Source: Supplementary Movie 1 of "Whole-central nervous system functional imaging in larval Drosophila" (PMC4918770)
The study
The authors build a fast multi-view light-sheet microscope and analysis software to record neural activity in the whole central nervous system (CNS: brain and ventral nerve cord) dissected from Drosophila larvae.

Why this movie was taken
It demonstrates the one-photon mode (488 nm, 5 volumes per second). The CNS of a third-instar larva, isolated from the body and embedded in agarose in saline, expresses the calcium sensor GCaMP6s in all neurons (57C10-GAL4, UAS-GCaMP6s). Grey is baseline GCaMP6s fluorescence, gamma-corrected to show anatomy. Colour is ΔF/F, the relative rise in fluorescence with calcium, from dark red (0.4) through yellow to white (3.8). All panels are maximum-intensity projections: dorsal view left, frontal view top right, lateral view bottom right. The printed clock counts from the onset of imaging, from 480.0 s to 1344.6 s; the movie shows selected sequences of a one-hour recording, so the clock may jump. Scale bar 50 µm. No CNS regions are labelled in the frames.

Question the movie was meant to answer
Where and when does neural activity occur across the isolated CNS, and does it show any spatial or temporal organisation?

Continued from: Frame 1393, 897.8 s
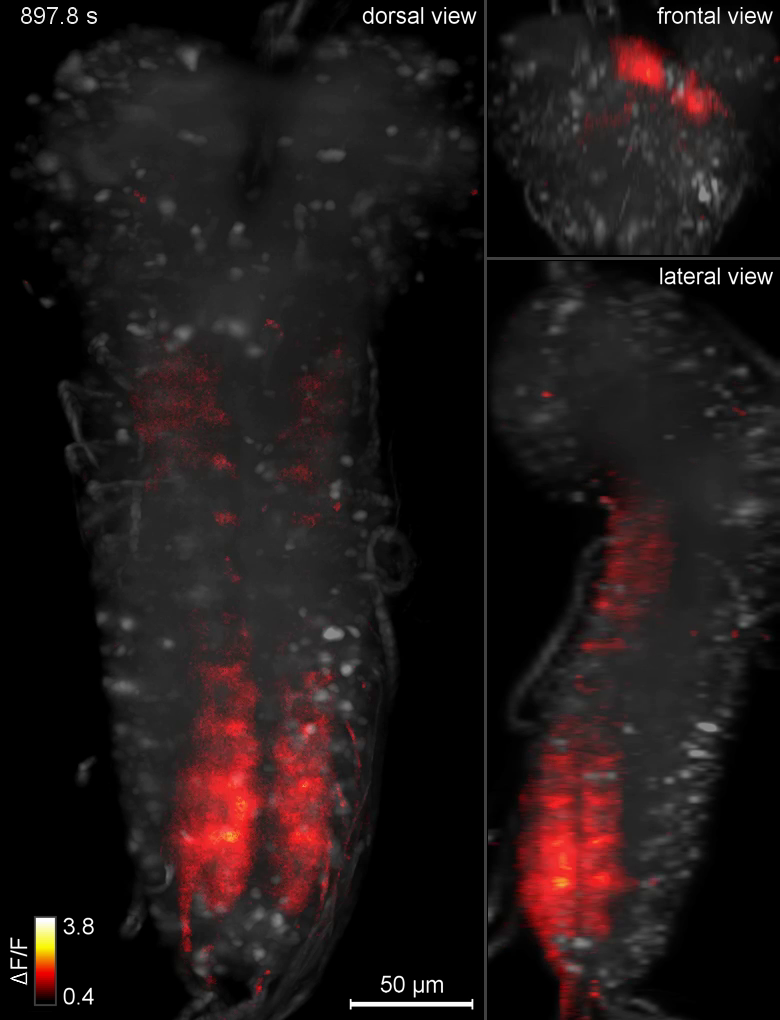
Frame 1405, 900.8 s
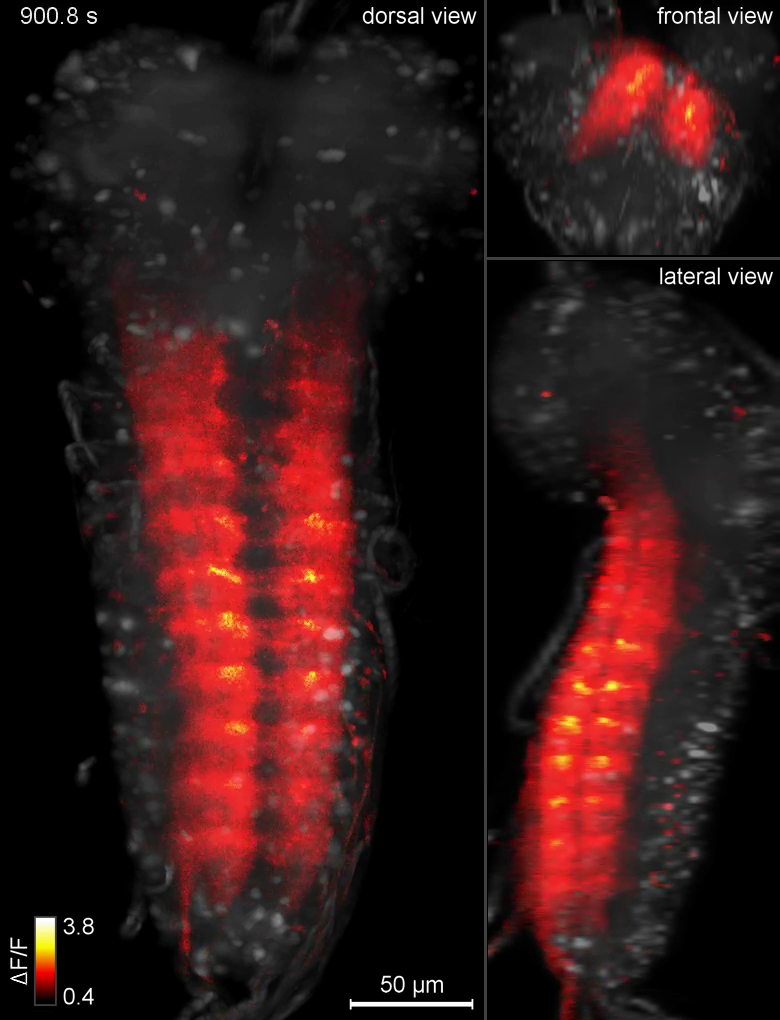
The posterior burst now travels forward as a wave, the order of segments that drives forward crawling in an intact larva. Calcium in the dorsal neuropil first intensifies in the posterior segments. Its brightest paired patches then shift about four segments, into mid-cord, by 900.8 s, while the posterior segments dim. Both sides advance together, so commissural connections probably keep them in step.

Small paired spots beside the midline light up ahead of the front, before the surrounding neuropil fills in, as expected if intersegmental interneurons prepare the next segment. Inhibitory GDL interneurons, for example, are known to fire ahead of the motor wave in isolated cords (PMC4829418), though these spots are unidentified. Along one flank, nerve fibres brighten at progressively more anterior levels while those farther back weaken, suggesting that motor output travels with the wave.

The anterior columns strengthen almost together as the front reaches mid-cord, much as at the end of the 595–597 s wave, so a shared drive probably adds to the wave. Some ventrolateral somata begin to rise only now; the brain lobes stay quiet.

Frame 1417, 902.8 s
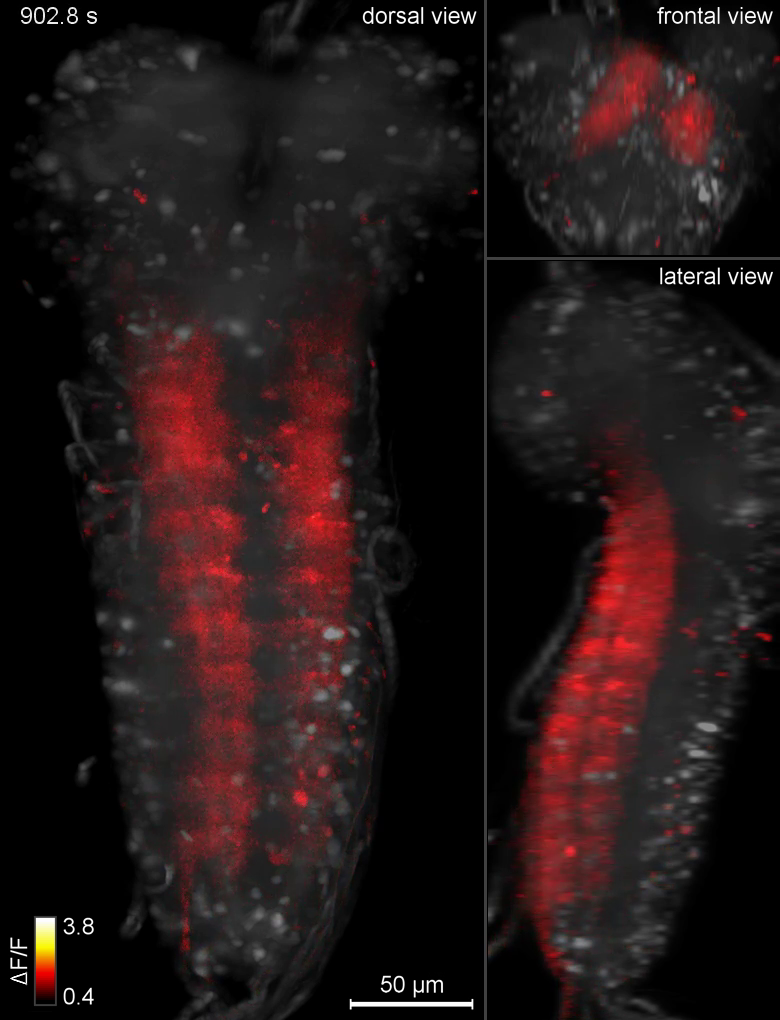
The wave loses its drive and calcium falls along the whole cord within 2 s, fast enough that GCaMP6s decay after firing stops could explain most of it. The shutdown keeps the wave's order. The posterior paired patches lose their peaks first, those toward the front of mid-cord are the last still standing out at 901.8 s, and by 902.8 s the strongest remaining neuropil signal lies in the anterior half. The anterior segments never flare as the posterior ones did, so the wave probably weakens as it travels, its forward shift now coming from earlier decay behind rather than new recruitment ahead. The posterior column on one side dims more than its partner, so left–right coupling is imperfect as the bout ends. Flank nerve fibres fade too, consistent with motor output falling.

Small somata near the anterior dorsal midline, and some ventrolateral ones, rise as the neuropil falls, again following the burst. A posterior soma also stands out, though the dimming neuropil may simply unmask it.

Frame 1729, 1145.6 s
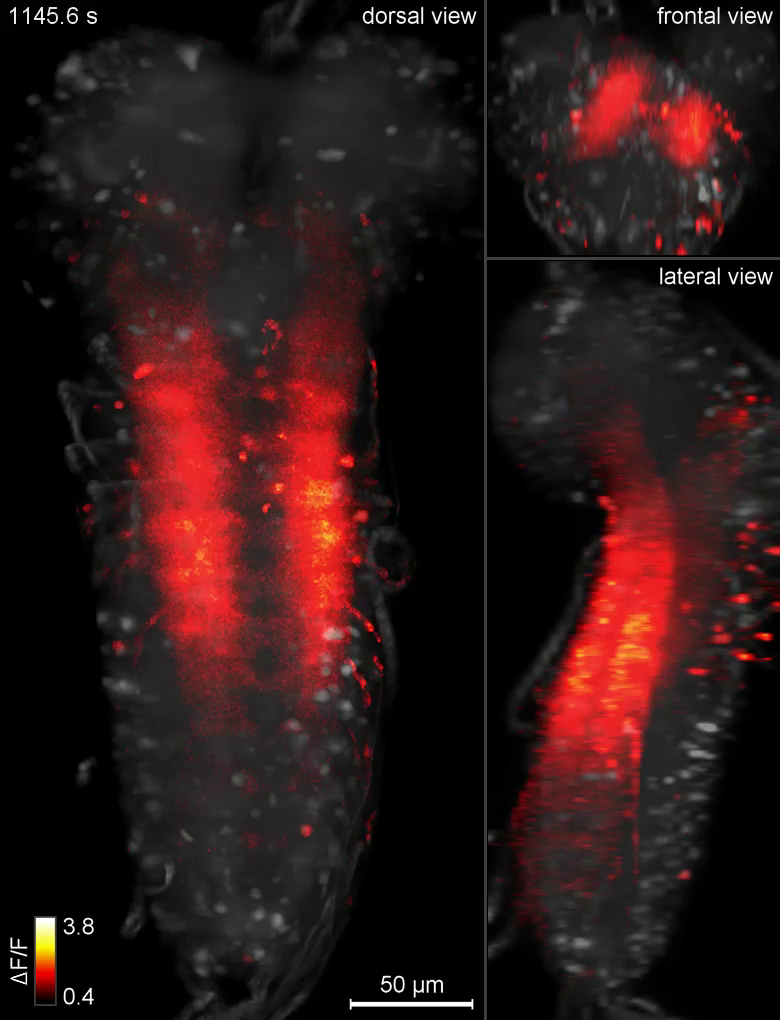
The cord rests, then launches a bout of the other type, starting at the front and probably heading backward. After the forward wave, only traces remain in the anterior neuropil at 913.8 s and the cord is nearly silent by 923.8 s. Dorsal midline somata clear in about 20 s, sooner than after the long bout, so their calcium probably scales with bout length.

The clock then jumps to 1115.6 s, and the cord stays quiet until about 1131 s. By 1134.6 s both anterior columns have risen weakly; by 1145.6 s they are strong, peaking near mid-cord while posterior neuropil stays weak. During the climb the two sides trade dominance (about 1140 and 1143 s), the same anterior alternation seen in the earlier backward bouts. This slow build-up, unlike the forward wave's few seconds, suggests recurrent excitation recruiting neighbouring segments. Nerve fibres brighten beside the mid-cord but not at the tip, consistent with motor output confined to recruited segments.

Ventral somata of the anterior cord and small midline somata brighten mainly after onset, while the brain lobes stay quiet. One network thus apparently starts bouts from either end.

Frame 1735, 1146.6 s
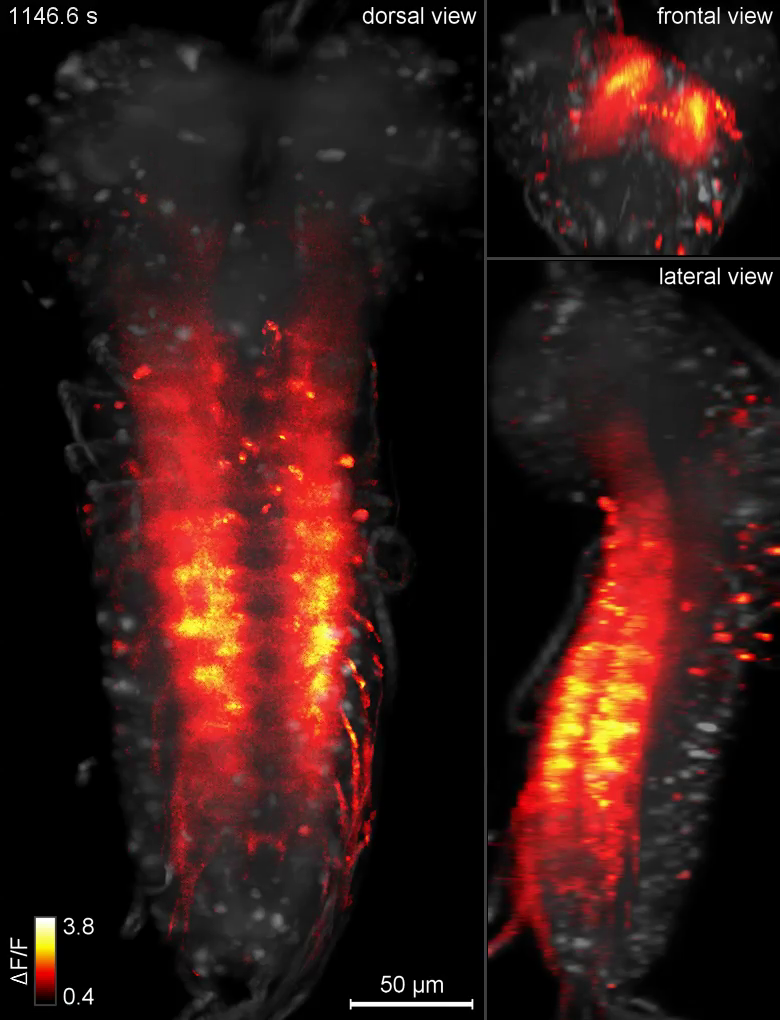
The bout now travels backward, the segment order of backward crawling. In 1 s the calcium peak in both neuropil columns intensifies and shifts about two segments rearward, and weaker signal spreads toward the tip. The anterior columns hold steady or dim slightly, so this is movement of drive, not just uniform strengthening.

The slow anterior build-up was therefore only the launch phase: once under way, the wave moves about as fast as the forward one, probably because recruitment crosses a threshold. The first backward wave, at 491–495 s, needed only a second or two of anterior build-up, so the length of the launch is variable while the speed of the wave is not.

Segmental nerve fibres brighten sharply along one flank and appear on the other, consistent with motor output following the wave. These nerves run rearward before leaving, so active axons beside the tip need not mean that tip segments are firing.

A small pair of spots beside the posterior midline strengthens ahead of the main front, as in the forward wave, so similar intersegmental elements may serve both directions. Most posterior somata and the brain lobes stay quiet.

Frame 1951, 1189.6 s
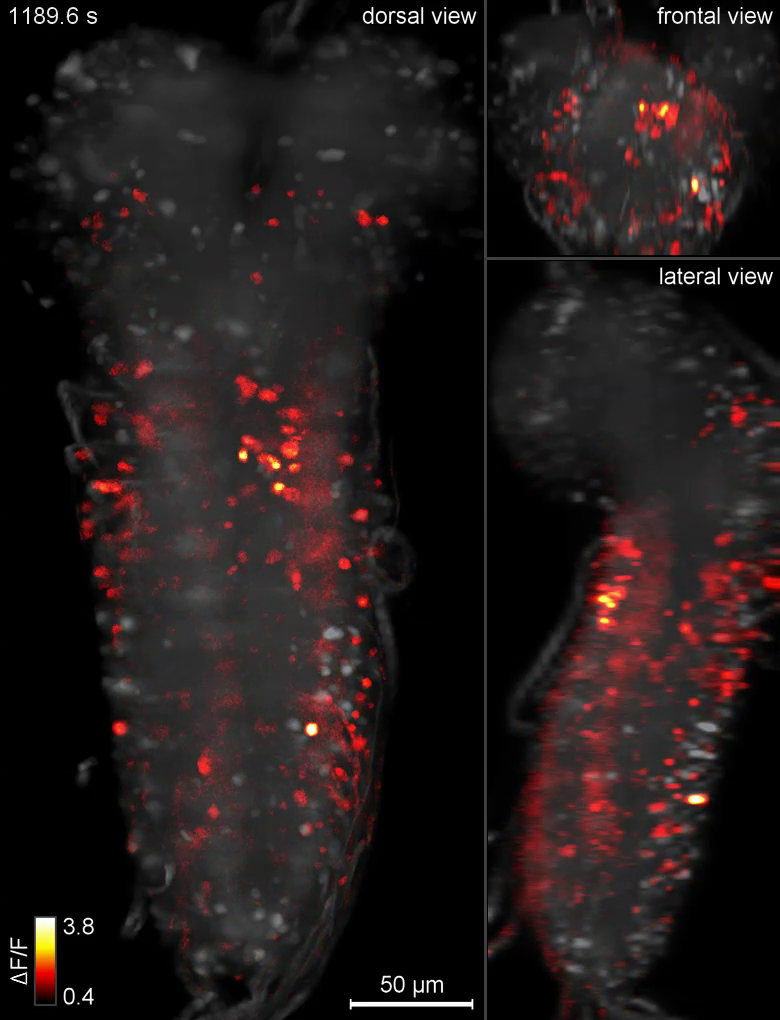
The cord completes this backward wave, fires three more, and then largely shuts down, leaving somata rather than neuropil carrying most of the calcium signal. The first wave reaches the posterior segments strongly by 1147.6–1148.6 s. For about 14 s afterwards the posterior columns dim and only the anterior columns stay strong, surging on alternate sides (about 1150, 1155 and 1159 s). Further backward waves then cross mid-cord at about 1164, 1172 and 1182 s, the last one weaker, each following an anterior rise that leans to the same side. Flank nerve fibres brighten with each wave, consistent with rhythmic motor output.

By 1189.6 s only faint neuropil activity remains, while dorsal midline and many ventrolateral somata stay high. One ventral posterior soma, bright since about 1167 s, stays near the scale's top without an equally bright partner, suggesting prolonged firing or calcium retention.

The tip somata build up from about 1160 s, stay brightest around 1168–1178 s while waves are running, and fade before the shutdown. This weakens my idea that they mark a bout's end, though a delayed inhibitory effect remains possible.

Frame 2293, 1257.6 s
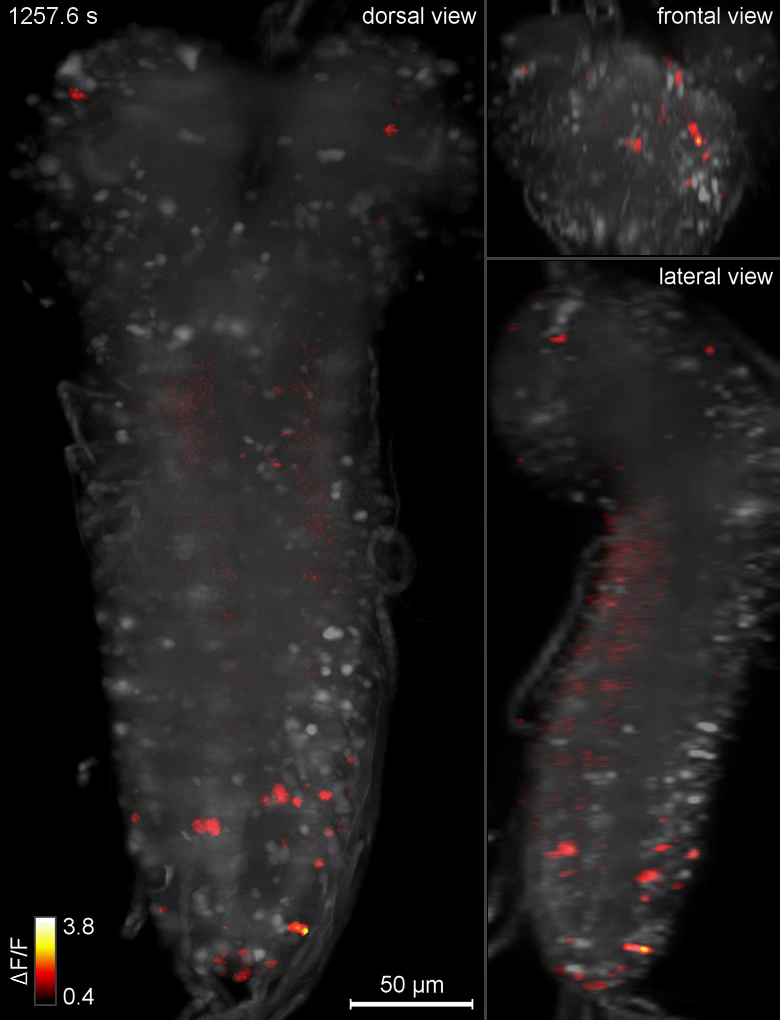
The cord fires one last weak backward wave, rests, then switches to a train of forward-type waves. At 1198.6–1200.6 s faint bilateral calcium moves from mid-cord into the posterior segments, and by 1212 s the cord is silent. The bright ventral posterior soma drops from the top of the scale to near threshold within about 3 s around 1203 s, favouring firing that stopped, although the reference baseline is raised after the long bout and exaggerates the fall.

Forward activity starts as a weak posterior wave at 1227.6–1230.6 s. A stronger one climbs from the back at 1237.5 s to the anterior cord at 1241 s, a brief mid-cord volley follows at 1244–1245 s, and a third wave runs from 1249 to 1254.6 s, each on both sides in step and with paired medial spots lighting ahead of the front. At 1257.6 s the cord is in the trough after it. These waves are slow, up to 5 s for five segments. Their low ΔF/F partly reflects the raised baseline, and only short stretches of nerve fibre light faintly.

Tip somata flare with the waves, from 1239 to 1251 s, then dim while somata on both sides of the posterior midline stay lit, perhaps sharing their input. Dorsal midline somata barely respond, consistent with calcium that scales with bout strength.

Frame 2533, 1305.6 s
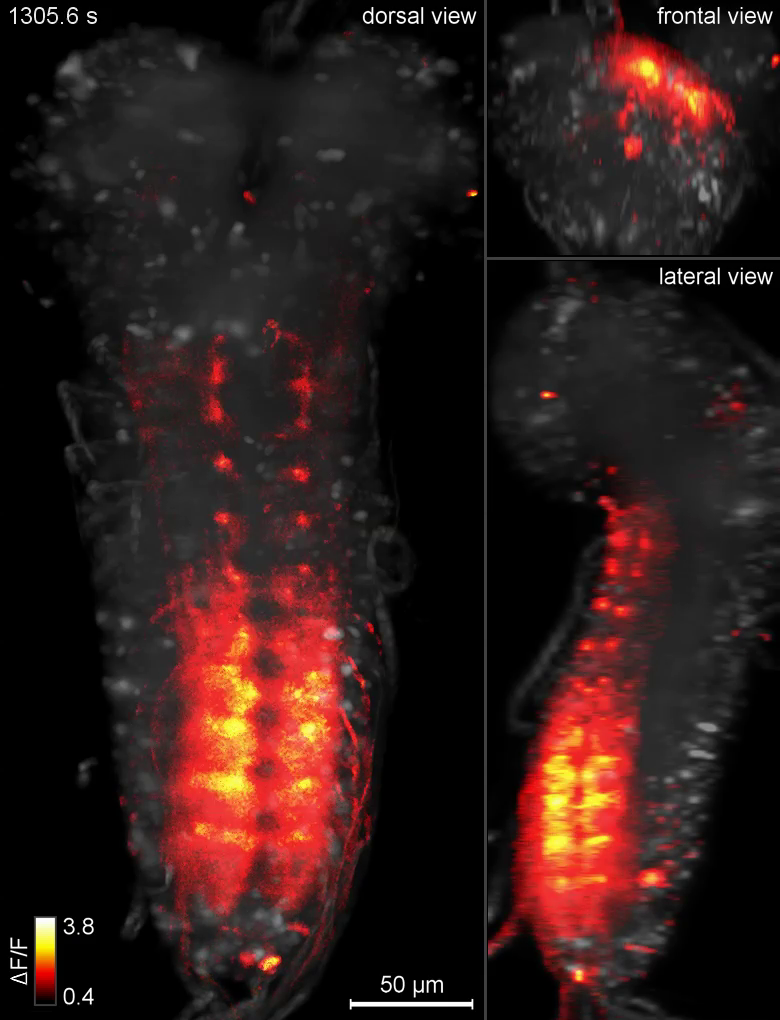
The cord fires two more forward-type waves, rests, then starts a stronger one. From 1260.6 s posterior calcium climbs segment by segment and reaches the anterior half of the cord by 1265.6 s; after a brief lull another wave rises from the back at 1272.6 s and spreads forward by 1277 s. With the previous two these starts are 10–12 s apart, a steady forward rhythm. Left and right keep step even in the anterior cord, unlike the alternating anterior columns of the backward bouts. Short stretches of flank nerve fibre light faintly, so any motor output is probably weak.

The posterior somata lit beforehand stay bright through these waves and fade afterwards, and the cord is silent from about 1283 to 1301 s. At 1302.6 s both posterior columns light again, with faint anterior activity, and by 1305.6 s the front has climbed several segments into mid-cord. Paired posterior patches are very active and fibres along one flank light up strongly, consistent with motor output. Paired spots beside the midline again extend ahead through the quiet cord, supporting a forward wave driven by intersegmental coupling.

A soma-sized spot at the lateral edge of the brain stays bright through the silence, apparently independent of the cord's cycle.

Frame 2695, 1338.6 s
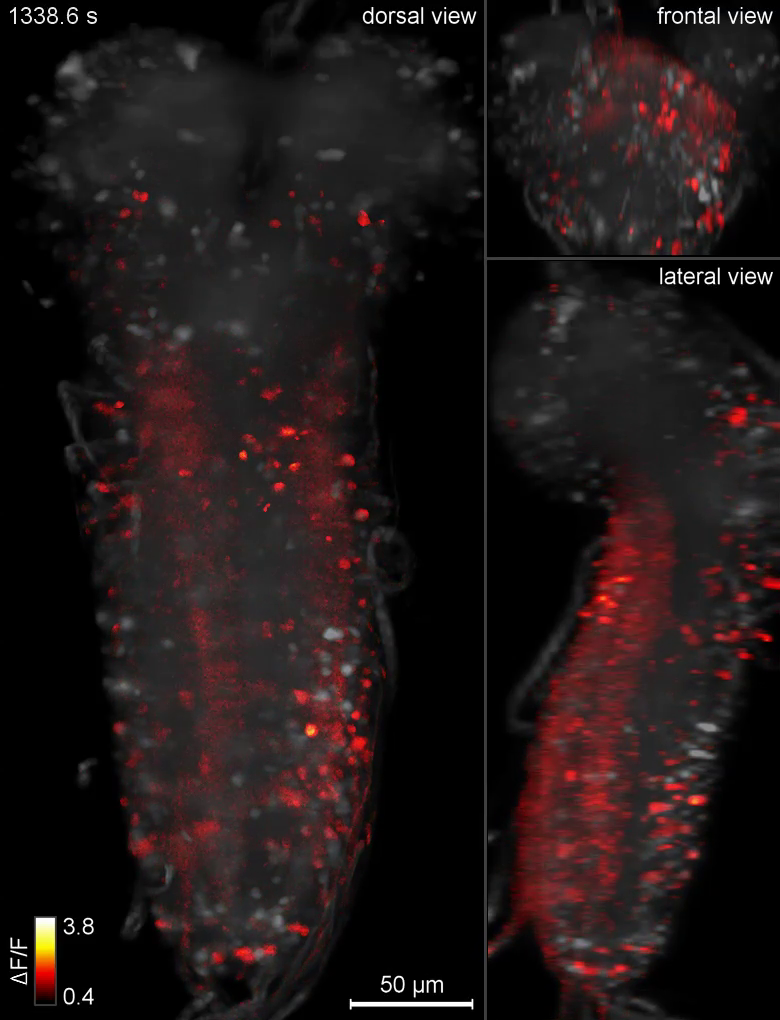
The cord carries the wave forward and follows it with three more forward-type waves before shutting down. The first reaches the anterior columns by 1306.6 s. The next starts at the back at 1310 s and is unusually fast, crossing to the front in under 2 s, with its brightest patches in mid-cord at 1311.6 s. The third builds in the posterior segments from 1318 s, waits there about 2 s, and sweeps forward by 1322.6 s; the last builds from 1328 s and sweeps through mid-cord to the front by 1334 s. Starts are therefore 7, 8 and 10 s apart, with the posterior build-up lengthening, as if each wave takes longer to recruit the next segments. Left and right stay in step throughout, including the anterior columns. Flank nerve fibres brighten with each wave and dim between them, as rhythmic motor output would.

Tip somata jump within seconds of the first posterior burst, stay near their maximum through two waves and the start of the third, and dim only as that wave sweeps forward. They evidently do not block posterior bursts. Ventrolateral and dorsal midline somata gain calcium across the bout and outlast the neuropil at 1338.6 s. The brain spot goes dark by about 1317 s, so its independence is less certain.

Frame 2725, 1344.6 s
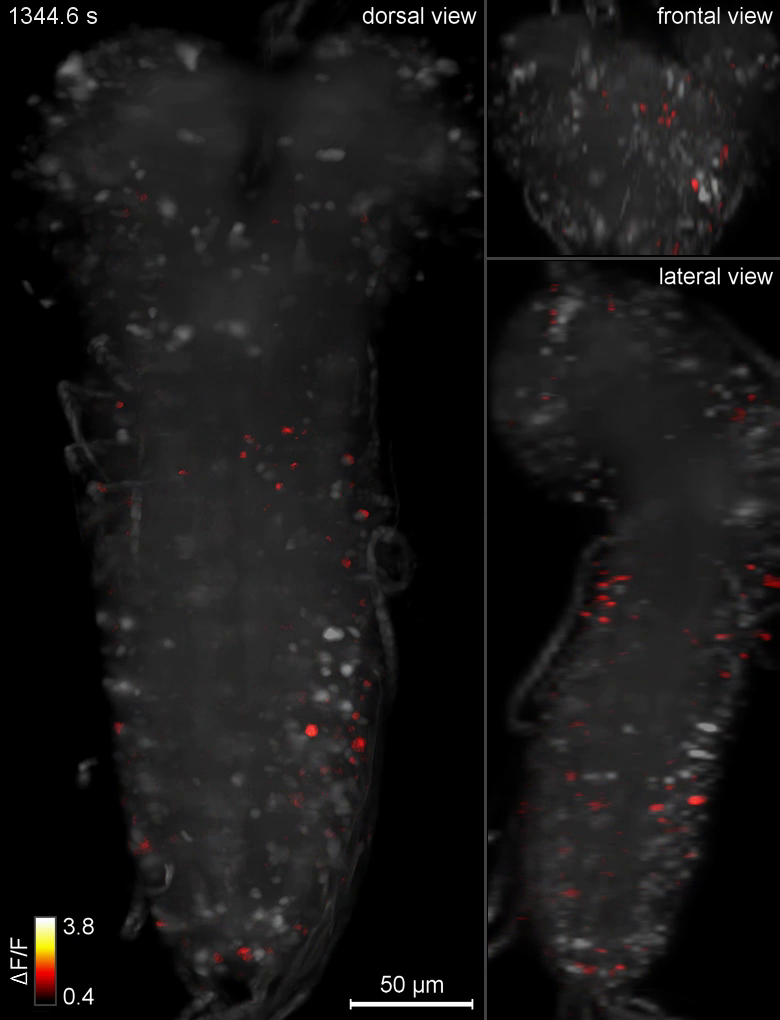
The cord ends the bout without re-igniting and returns to rest. Neuropil calcium falls smoothly on both sides, with most of the signal gone within 2–3 s. GCaMP6s decay after firing stops could account for most of that, so synaptic drive had probably already ended. The anterior columns clear by about 1340.6 s, while a thin strip of posterior dorsal neuropil, where motor dendrites are known to lie, lasts a few seconds longer. The prolonged anterior activity that closed several earlier bouts is therefore not a rule. The last wave did reach the anterior cord, but its posterior segments had been active longest, since about 1328 s, which may be why their trace lingers.

Somata fade more slowly. Dorsal midline cells, some tip and ventrolateral cells, and one especially bright ventral posterior soma still hold calcium at 1344.6 s. All are dimming, which favours slow clearance over renewed firing, though some continued firing is possible. The brain lobes stay nearly silent, so across these sequences the cord's organised bouts start and stop without widespread detectable brain activity.

